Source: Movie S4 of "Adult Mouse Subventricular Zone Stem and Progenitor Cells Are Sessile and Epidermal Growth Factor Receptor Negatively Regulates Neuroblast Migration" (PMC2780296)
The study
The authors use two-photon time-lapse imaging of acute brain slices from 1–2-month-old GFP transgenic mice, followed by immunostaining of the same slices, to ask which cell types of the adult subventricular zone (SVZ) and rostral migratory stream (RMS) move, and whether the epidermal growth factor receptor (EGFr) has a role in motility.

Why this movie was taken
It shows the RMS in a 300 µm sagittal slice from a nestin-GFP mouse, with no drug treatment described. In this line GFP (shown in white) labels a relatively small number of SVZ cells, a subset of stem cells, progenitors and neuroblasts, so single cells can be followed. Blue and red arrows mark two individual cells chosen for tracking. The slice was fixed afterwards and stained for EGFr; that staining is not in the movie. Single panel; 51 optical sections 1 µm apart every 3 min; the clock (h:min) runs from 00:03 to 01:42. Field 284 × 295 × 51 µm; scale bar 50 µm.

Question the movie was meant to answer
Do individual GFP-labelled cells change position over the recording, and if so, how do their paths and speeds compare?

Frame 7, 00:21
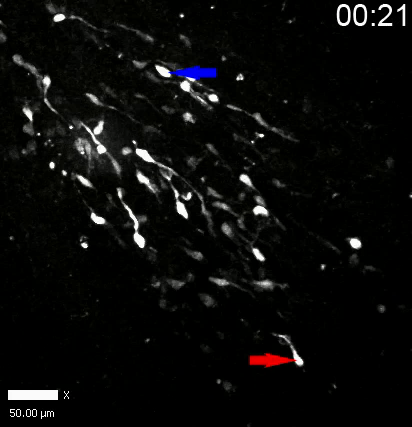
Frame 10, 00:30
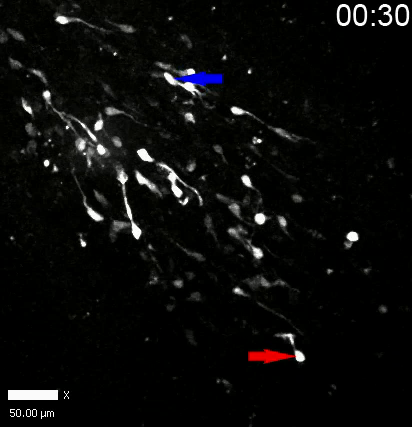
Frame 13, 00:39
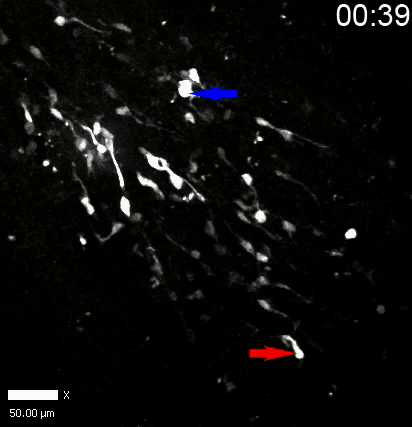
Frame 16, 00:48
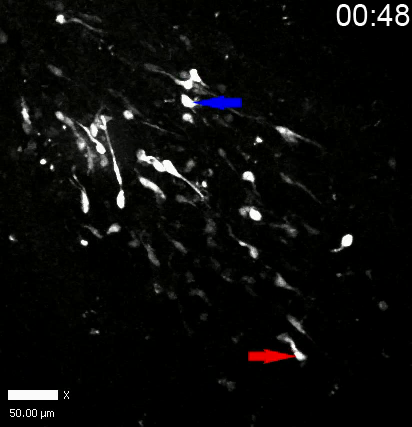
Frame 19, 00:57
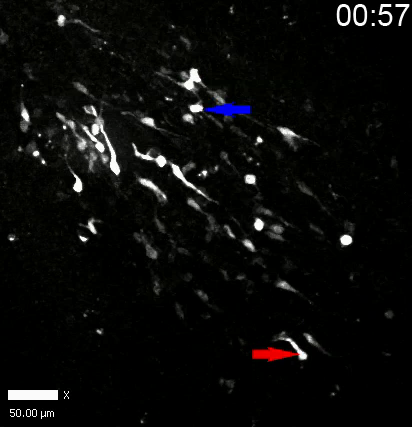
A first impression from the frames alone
Possible relay or identity swap: the arriving tracked cell may stop while the paused cell ahead of it departs. Seen: three somata meet here: the arriving tracked cell, a cell ahead that moved the same way until about frame 6 and then paused with fine splayed processes (frames 9-12), and a stationary cell above. After the merge at frame 13, one soma lies near the arriving cell's last separate position and stays parked for the rest of the movie. The soma that carries the arrow onward emerges near the paused cell's position. By nearest position, a swap needs the smaller displacements; continuity of the arrow needs the tracked cell to pass the other within about 6 min. Inference: if swapped, the approximately 200 µm blue track joins two cells, and the arrival of one cell may coincide with restart of another. The earlier notes admit the identity gap but not this alternative.

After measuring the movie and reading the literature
Tracked cell probably passes beneath a parked neighbour
In the one encounter seen, two brain cells that seem to merge and perhaps swap places most likely lie at different depths, so the tracked cell slides past while its neighbour stays put.

The decisive test, the original z-stacks, cannot be run. What follows is one encounter in one slice, judged from a second view of the same recording; it is not a repeat.

Neuroblasts in the rostral migratory stream move in jumps with rests. If a newcomer's arrival set a resting cell going, that would be interesting. The first reader saw a possible case: the blue-arrow cell meets a paused neighbour, they fuse in the picture, and one leaves.

The meeting is real in the flat projection: one saturated blob at frame 13, two somata at frame 14. The claim that position favours a swap is not. The parked soma sits within a few pixels of where the paused cell already was, and total displacement slightly favours continuity, 10.0 against 11.8 um. That margin decides nothing.

Movie S5 shows the same stacks obliquely. There the arrowed body is separate from the paused cell and its stationary companion in 9 of 9 frames (9-17) at one middle threshold, and in 34 of 36 frame-threshold tests, with 2 not judgeable. The same method does detect overlap with another, dim cell in frames 14-15. A camera fitted to the grid box puts the arrowed cell at about 29-32 um just before the meeting and 29-33 um after; the paused cell is at about 19 um at frames 5-6 and the parked soma at 17-19 um afterwards, in 6 of 6 frames. The simplest reading is that one cell passes another at a different depth.

Measurements against this deserve equal notice. In frames 8-12 the paused soma fades at its expected place in S5, and the pair loses area, then regains it at frame 13. Its depth there is unmeasured. Back-projection of the lower body did not settle the point. At lower thresholds bodies run together (frame 18 at 90; frames 9-12 at 75). A hidden exchange is therefore unlikely, not impossible: I give continuity about 90% and swap about 7%.

One trap is removed. The forked rod ahead of the arrowed soma is not the paused soma, since both are visible at frame 7; it is probably the arrowed cell's leading process, seen through the paused cell in the flat view.

The paper tracked the cell in 3D but its stills skip the crossing, and the passages read do not discuss it. Its step plot shows no jump. The 197 px track is 136 um, not 200. Resting and restarting are known (PMC7556871). Seen: an overlap in projection. Untested: why the neighbour paused, and any effect of one cell on the other.

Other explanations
1. Identity swap (about 7%). For: fusion and clipping in S4; the fading of the paused soma and the pair's area dip and recovery; back-projecting the lower body at depth 0.6 covers 0.58-0.82 of the paused soma's bright pixels in frames 8-11, so S4 brightness there cannot by itself prove a second soma. Against: coverage at depth 0.6 is only 0.13 at frame 12 (0.82 if 0.7), both depths return unchanged, and no bridge is seen in frames 9-17 at threshold 90 or higher. The 3D cost to frame 14 is 14.8 + 15.1 um for swap, 10.2 + 2.7 for continuity, but this takes the paused cell's depth from frame 6.
2. Relay, arrival restarting the paused cell (about 2%, part of the swap case): needs the swap and a causal test; 1 event cannot give cause.
3. Touch in passing without swap: fine contact cannot be excluded.
4. Authors' tracking error at the crossing: this is the swap case; Fig. 5G shows steps of about 3-6 um around frames 11-14 and no jump, weak evidence since a swap need not give a large step.

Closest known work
PMC2780296 (source, opened in passages): same cell traced continuously in 3D, saltatory movement; the crossing is not discussed. PMC7556871 (opened in passages): RMS neuroblasts alternate migratory and stationary phases, linked to ATP/ADP and autophagy; same resting behaviour, and no arrival-triggered restart in the passages read. Seen as abstract openings only: PMC4324876, PMC8583928, PMC13542502 (neuroblast contact raises oligodendrocyte-progenitor motility, a different cell pair). Left as new: nothing biological, only the depth check of this one crossing.

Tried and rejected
Brightness identity in S4 (clipped). 2D nearest position alone (under 2 um margin). Automatic S5 centroids for the paused cell at frames 7-9 (pulled towards the touching stationary cell). Back-projection of S5 bodies into S4 to prove a separate paused soma in frames 8-12: inconclusive, the result depends on assumed depth and the low-threshold masks include grid lines. The burnt-in scale bar (disagrees with field and Fig. 5G). My earlier 97% was too high, as it had not tested frames 8-12 for the paused soma. An up-stream process on the parked soma after frame 14 was dropped as a lead: a dim neighbour overlaps it.

